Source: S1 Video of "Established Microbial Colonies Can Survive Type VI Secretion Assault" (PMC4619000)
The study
The authors use individual-based simulations and live-culture competitions to examine the ecological role of type VI secretion (T6S), a system that injects effector proteins from one bacterial cell into a neighbouring cell. A contractile sheath pushes an inner tube out of the cell when triggered.

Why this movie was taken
It illustrates, at single-cell level, a mixture of Vibrio cholerae strain 2740-80, which has T6S, and Escherichia coli MG1655, which serves as the competitor. The V. cholerae T6S sheath is labelled with GFP (VipA-msfGFP in the methods; green); E. coli is unlabelled and appears as dark grey cells. The grey image looks like phase contrast, but the paper does not say so. Strains were mixed 1:1 on an LB 1% agarose pad and imaged at 37°C, starting 10–20 min after mixing. The frame is a grid of 24 small fields (6 columns by 4 rows); the caption does not explain the grid. 60 frames, 30 s apart, about 30 min. No clock or scale bar is visible in the frames shown.

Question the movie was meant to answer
What happens to cells of each species when they grow side by side, and where and when?

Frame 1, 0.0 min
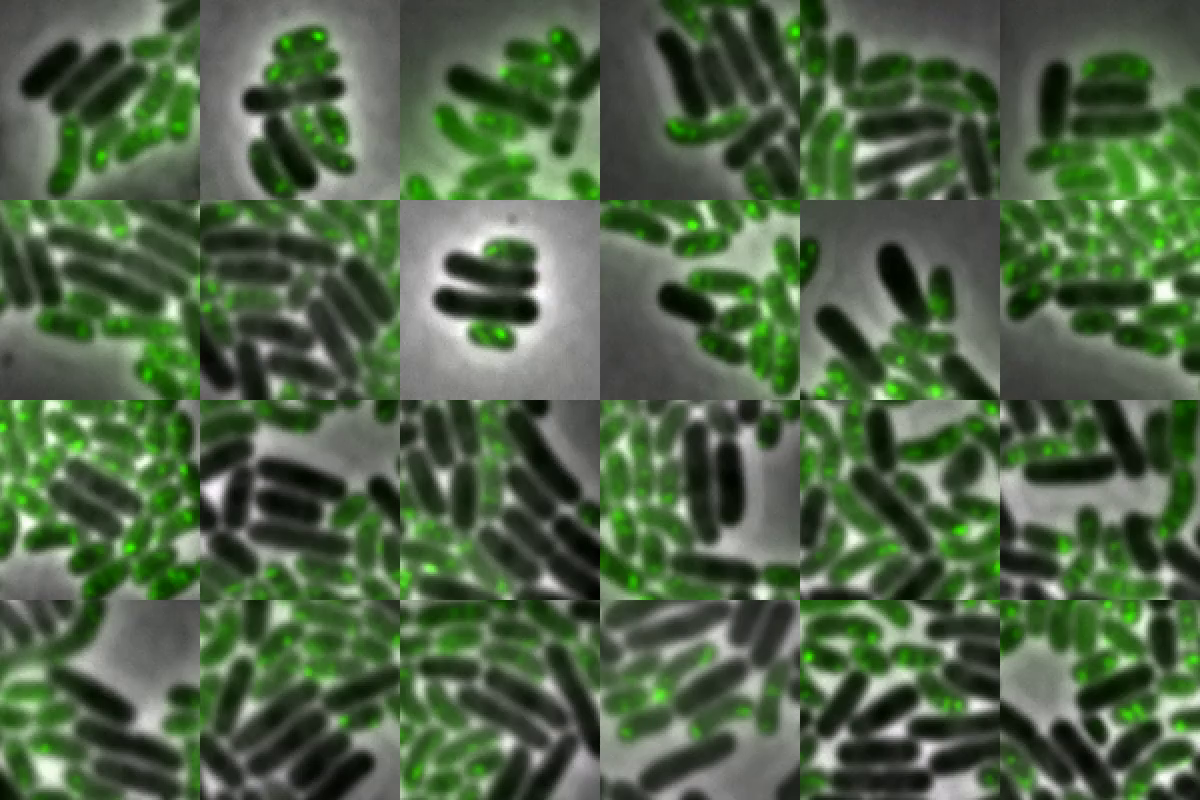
Two bacteria are sharing an agar surface, and only one carries a contact-range weapon. In *V. cholerae*, sheath subunits assemble from a cytoplasmic pool into a long tube anchored at the envelope; contraction then drives the inner tube and its effectors out through the membrane, and the spent sheath is dismantled and recycled. Other work shows that its effectors attack membranes and cell wall, and that sister cells are protected by immunity proteins. *E. coli* MG1655 has no T6S to answer with, so its defence is mostly to grow, or to stay out of reach.

The weapon is already in use: VipA-msfGFP is diffuse in most *V. cholerae*, with bright foci or short bars in many that are probably assembled or contracted sheaths. Foci also occur in cells surrounded by their own kind, so assembly does not seem to require *E. coli* contact. Nearly all *E. coli* are still smooth, dense rods, implying intact envelopes, even where they touch *V. cholerae*. One unusually rounded, paler cell could be an early casualty, but a single frame cannot show that. Some *E. coli* lie at the species border and others are shielded by sisters, so the movie can test whether death follows contact and whether growth outpaces it.

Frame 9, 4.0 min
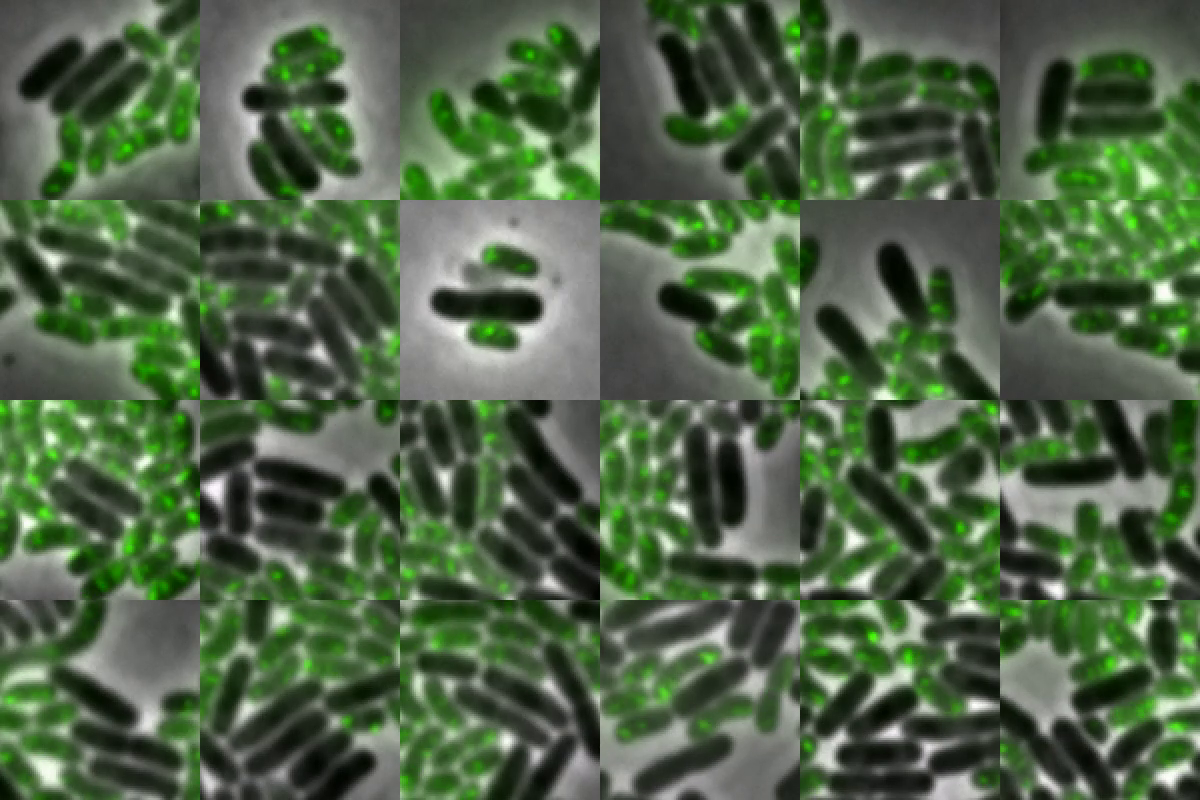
The first *E. coli* are losing wall integrity and dying, while touching *V. cholerae* stay intact. In the isolated group of four, the *E. coli* against the upper *V. cholerae* is still a rod at 0.5 min; by 1.0 min it has become one large and one small rounded body. A rod shape depends on peptidoglycan resisting turgor, so this collapse within about 30 s suggests the wall was cut, fitting known T6S effectors such as the wall-degrading VgrG-3 (PMC3857813). The bodies stay dense until 3.0 min, about two minutes, so membranes probably still held the cytoplasm; by 3.5 min only a faint ghost remains, meaning the contents have escaped. A second *E. coli*, among *V. cholerae* in another field, keeps its rod shape until 2.5 min and is a set of dense rounded bodies at 3.0 min.

VipA foci change position and brightness within *V. cholerae*, consistent with sheath turnover. Yet the dead cell's sister survives beside a *V. cholerae* with bright sheath-like structures, as do most bordering *E. coli*: contact alone does not guarantee rapid death. The injection itself is inferred.

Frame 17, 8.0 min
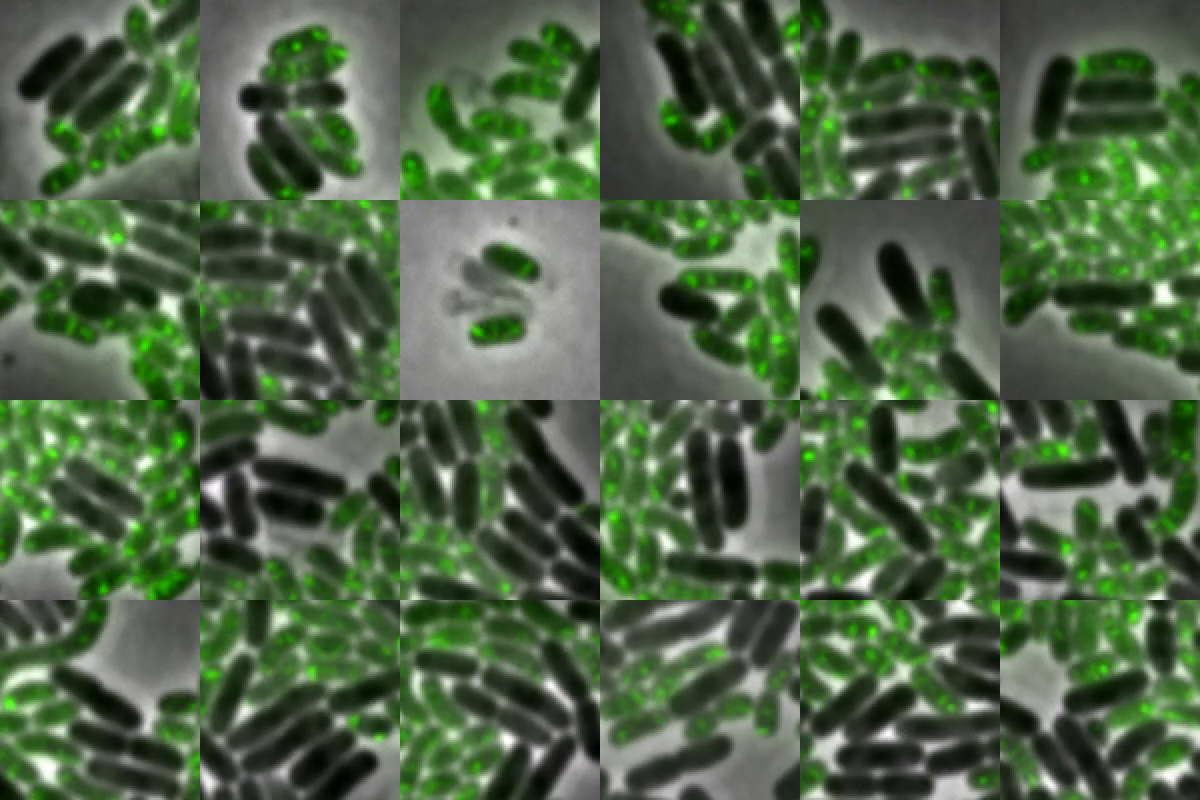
Killing is spreading along the species border, and *E. coli* are failing in more than one way. In the isolated group, the surviving sister remains a dense rod until 7.5 min and is a pale ghost by 8.0 min, so its envelope failed within about half a minute with no rounded stage seen. In another field, the outermost of three stacked *E. coli*, facing *V. cholerae*, turns mottled over several minutes and is a pale remnant by 5.5 min, while the two behind it stay intact. The second casualty noted earlier stays dense and rounded until about 5.5 min, then empties by 6.0 min, and a further border *E. coli* goes from rod to dense bodies between 4.5 and 5.0 min and has not yet lysed.

A slower form appears as well: *E. coli* that are still rods push out a small, dense, round bleb, one at its end from about 5 min and another on the side facing *V. cholerae* from about 6.5 min. A bleb on an otherwise intact rod suggests a local hole in the wall, through which turgor drives membrane and cytoplasm. Probably the dose, effector mix or site of damage decides whether the wall gives way at one spot, the whole rod rounds up, or the cytoplasm escapes at once.

The sister's earlier survival was a delay, not protection. VipA structures keep rearranging in the adjacent intact *V. cholerae*, consistent with repeated firing, though which cell struck is unclear.

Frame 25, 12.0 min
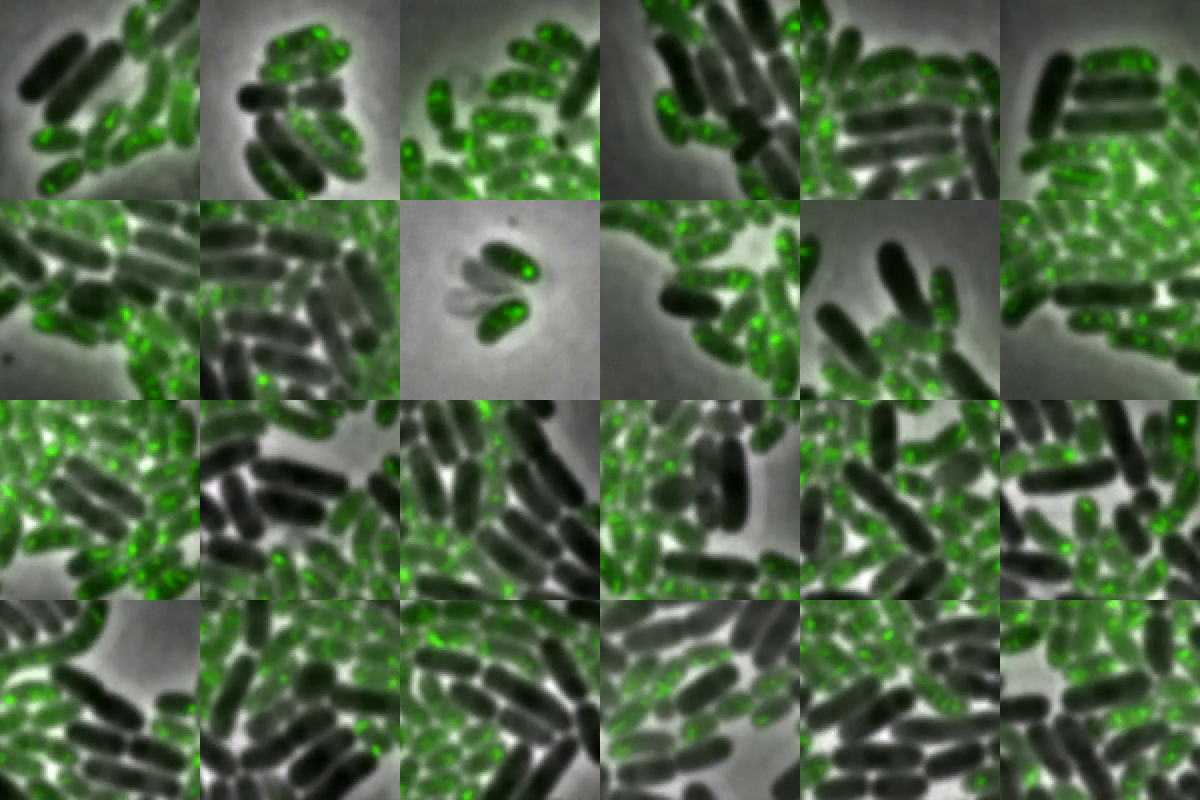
Border attack continues, mostly as wall failure with the cytoplasm still held by membrane. A border *E. coli* that is a rod at 8.0 min swells by 8.5 min and is a dense two-lobed body by 9.0 min; another, at the edge of a parallel stack, goes from rod at 11.0 min to a dense ball at its end with a paler rod behind it by 11.5 min. The damage is often local and progressive. The side bleb seen earlier enlarges against a rod that keeps its shape until 10.5 min, and by 11.0 min that rod has collapsed with much of its dense content in the bulge toward *V. cholerae*. In another field the rod itself pales as the bleb at its end stays dense, which suggests cytoplasm is moving out through a breach while most of the rod-shaped wall remains. A further *E. coli* starts a small round swelling at its pole by about 10 min.

The fast route also recurs: in another stack of three, the *E. coli* facing *V. cholerae* is dense at 8.0 min and gone by 8.5 min, while the two behind stay rod-shaped. That is the second stack to lose its exposed outer member first, consistent with a weapon limited to touching neighbours; the dead cell probably spaces its sisters from attackers for a while.

Rounding does not set a fixed clock, since some bodies formed earlier are still dense. *V. cholerae* stays intact, its VipA structures still rearranging, even in the pair left with only ghosts, so sheath cycling evidently continues without living prey.

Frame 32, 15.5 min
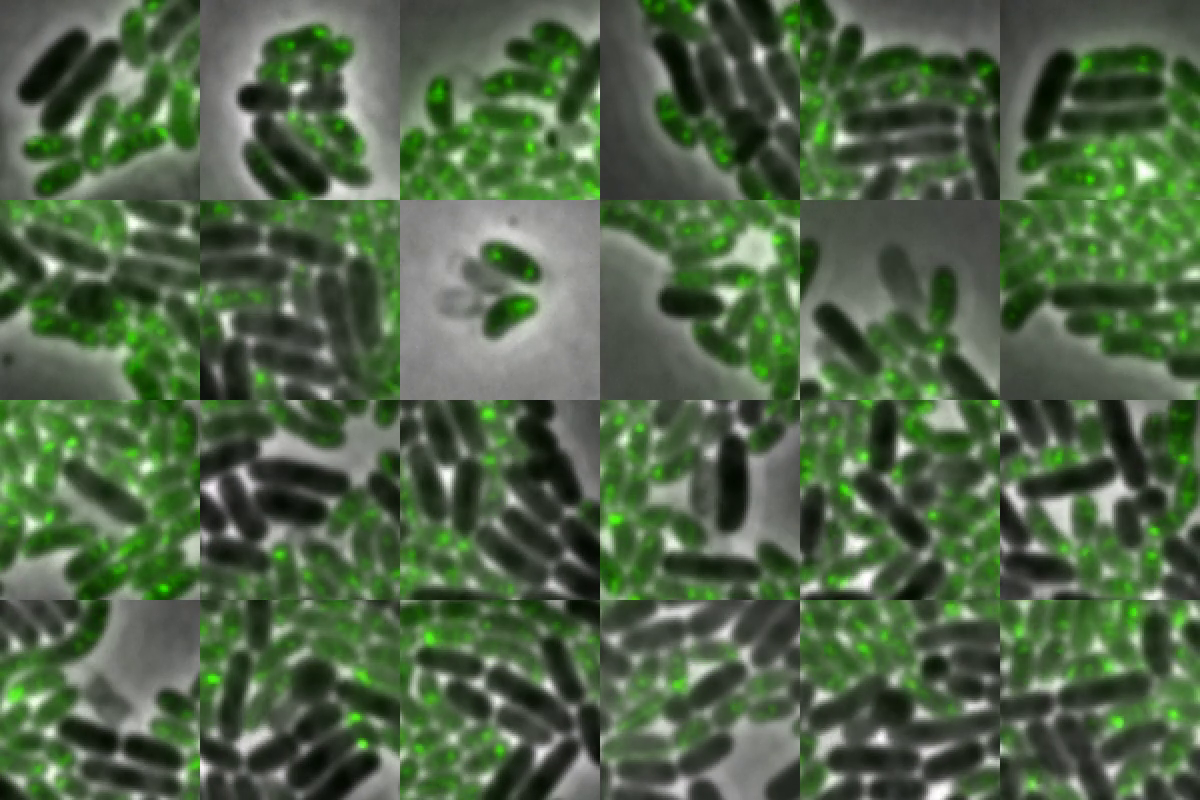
Killing continues at the border, and several deaths show that much of the wall can outlast the cell. The *E. coli* at the open edge beside a *V. cholerae* is dense at 13.5 min and pale by 14.0 min, yet its ghost still has a rod outline at 15.5 min. Most of its peptidoglycan sacculus therefore probably survived while cytoplasm escaped through failed membranes or a local wall breach. The cell that collapsed beside its sister at 11.0 min loses its dense bulge between 14.5 and 15.0 min, leaving a pale, elongated remnant against the intact sister. A bleb that had swollen at the end of a paling rod bursts around 13.5 min; by 14.0 min the flanking *E. coli* have closed the space.

The rounding route can also be quick: at another edge, an *E. coli* still a constricted rod at 13.5 min is three dense rounded bodies at 14.0 min and a pale remnant by 14.5 min. A constricted *E. coli* among *V. cholerae*, probably dividing, shortens at 14.5 min as a rounded body appears beside it, while the rod stays dense. Of two side-by-side *E. coli* enclosed by *V. cholerae*, one disappears between 14.5 and 15.0 min while its sister stays a rod, and a further *E. coli* bulges into a dense body at one pole by 15.5 min as the rest of its rod pales.

*V. cholerae* stays intact, its VipA foci still rearranging, and in one field its cells move into an open gap, probably pushed by growth.

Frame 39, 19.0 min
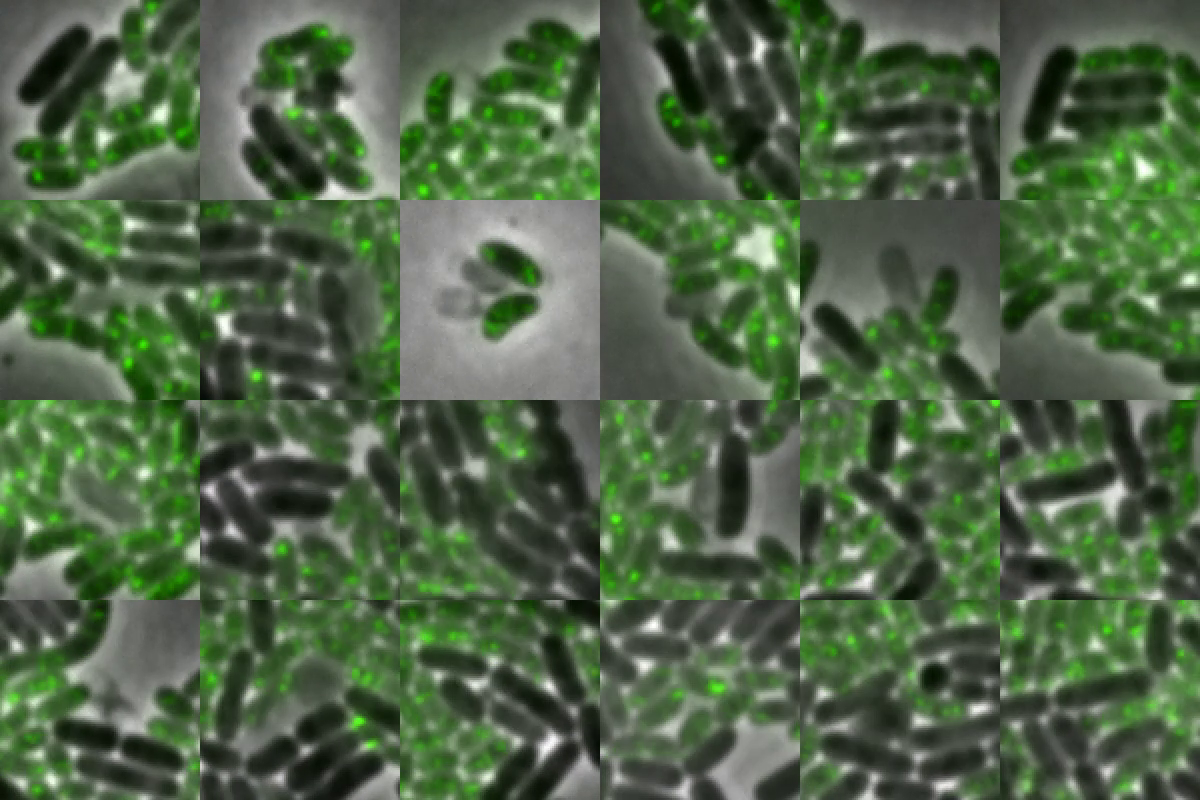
Delayed deaths are now adding to new ones: *E. coli* whose walls failed earlier are finally leaking out, while rods still intact at 15.5 min are being killed. The large rounded body that formed at 11.5 min is dense at 15.5 min and pale at 16.0 min, and its ghost stays round. The border *E. coli* that rounded at 5.0 min holds for about 12 minutes, then fades at 17.0 min and is gone by 17.5 min; wall failure therefore looks like a prelude to lysis, of variable length. The round body growing at another *E. coli*'s pole becomes larger and denser, as if it were still filling from the rod behind it, so its membrane probably still holds.

The fast route also continues. A long rod between *V. cholerae* is dense at 17.0 min and gone at 17.5 min, and a second *E. coli* amid *V. cholerae* goes between 17.5 and 18.0 min. In both places *V. cholerae* shift into the vacated space within about a minute, probably through growth pressure from packed neighbours. Between 18.5 and 19.0 min, an *E. coli* surrounded by *V. cholerae*, one at an open edge and the outer member of a parallel pair each turn pale; the first keeps a rod-shaped ghost, and the pair's inner sister stays dense. Elsewhere a rod intact at 18.0 min has rounded by 18.5 min, probably from a wall breach.

In the isolated *V. cholerae*, a bright VipA bar gives way to dimmer, shifting structures, consistent with sheath recycling without living prey.

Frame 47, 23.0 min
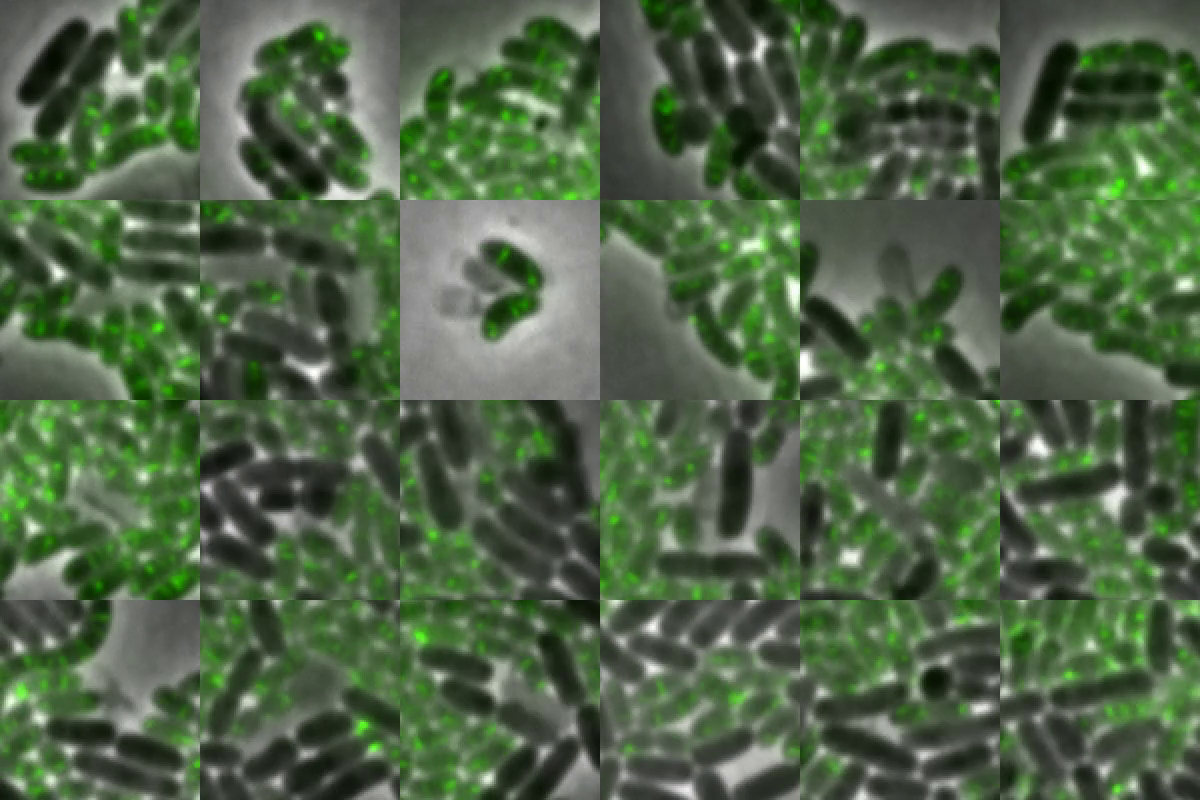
*E. coli* killing continues by both routes. The constricted *E. coli* among *V. cholerae* is dense at 19.5 min; by 20.0 min both its halves are pale, rod-shaped ghosts, and the rounded body it had shed beside it is gone too. Probably this was a dividing cell with still-connected cytoplasm, so that one membrane failure emptied all three parts, though separate hits are possible.

Most of the other new damage is wall failure. A long *E. coli* rod that was intact at 21.5 min is two dense bodies at 22.0 min. Another, facing *V. cholerae*, breaks into dense lobes from about 21.5 min, and these empty between 22.5 and 23.0 min, about a minute later. Two more *E. coli* bulge at the pole next to *V. cholerae*, at about 20.5 and 21.0 min; one of these rods pales as its bulge fills, which again points to cytoplasm leaving through a local hole. The rod that rounded at 18.5 min has lysed by 21.0 min, whereas an older, nearly spherical body enlarged until about 22 min and is still dense, so the lag before lysis remains highly variable.

Intact *V. cholerae* now squeeze an earlier rod ghost into a narrow slit. Growth pressure on a turgor-less envelope probably explains this, and it would return space and contact to the attackers.

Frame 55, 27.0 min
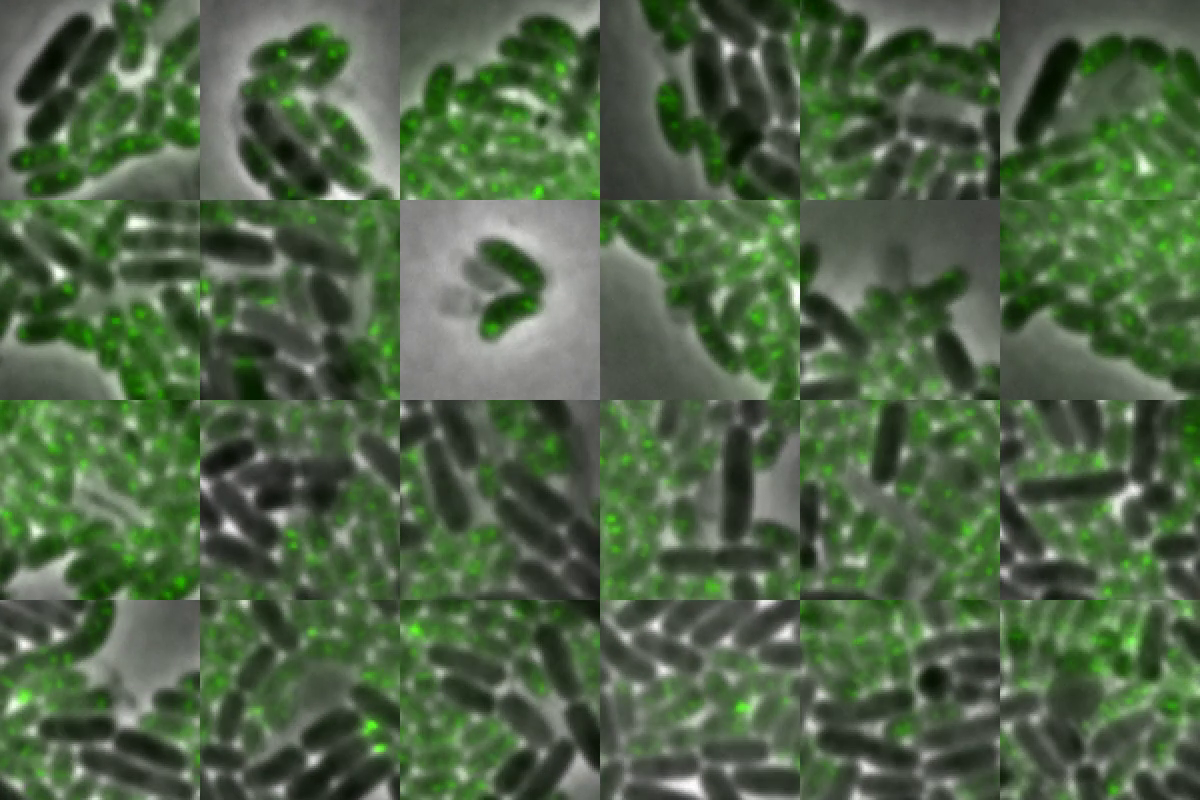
Groups of *E. coli* held among *V. cholerae* are being cleared. Two parallel *E. coli*, each with *V. cholerae* along its free side, are both still rods at 23.5 min, the upper already paling, and both are pale by 24.0 min; the space they filled is an enclosed pale patch at 27.0 min, while the larger rod beside them, at the open edge, stays intact. As each had its own attacker, two separate hits could explain the near-simultaneous deaths. In the neighbouring field, the *E. coli* that had been bulging at its pole loses both bulge and rod between 23.5 and 24.0 min while its inner sister stays dense, again fitting a weapon limited to touching neighbours. A second bulging *E. coli* in another field empties over 23.0–23.5 min, and a large dense body beside a stack vanishes between 26.5 and 27.0 min.

One long *E. coli* shows the rounding route in full: still rod-like at 25.0 min, a dense rounded body at 25.5 min, then steadily paler from 26.0 to 27.0 min while its round outline persists. Its membrane probably began leaking within about half a minute of the wall yielding, slowly rather than bursting. Yet the near-spherical body and an earlier rounded pair remain dense.

Shielded *E. coli* are still growing: in the stack that lost its outer member at 8.0–8.5 min, the sister behind has separated into two rods by 24.0 min. *V. cholerae* stays intact. Its VipA foci look softer, but slight defocus could explain this, so I infer no drop in firing.

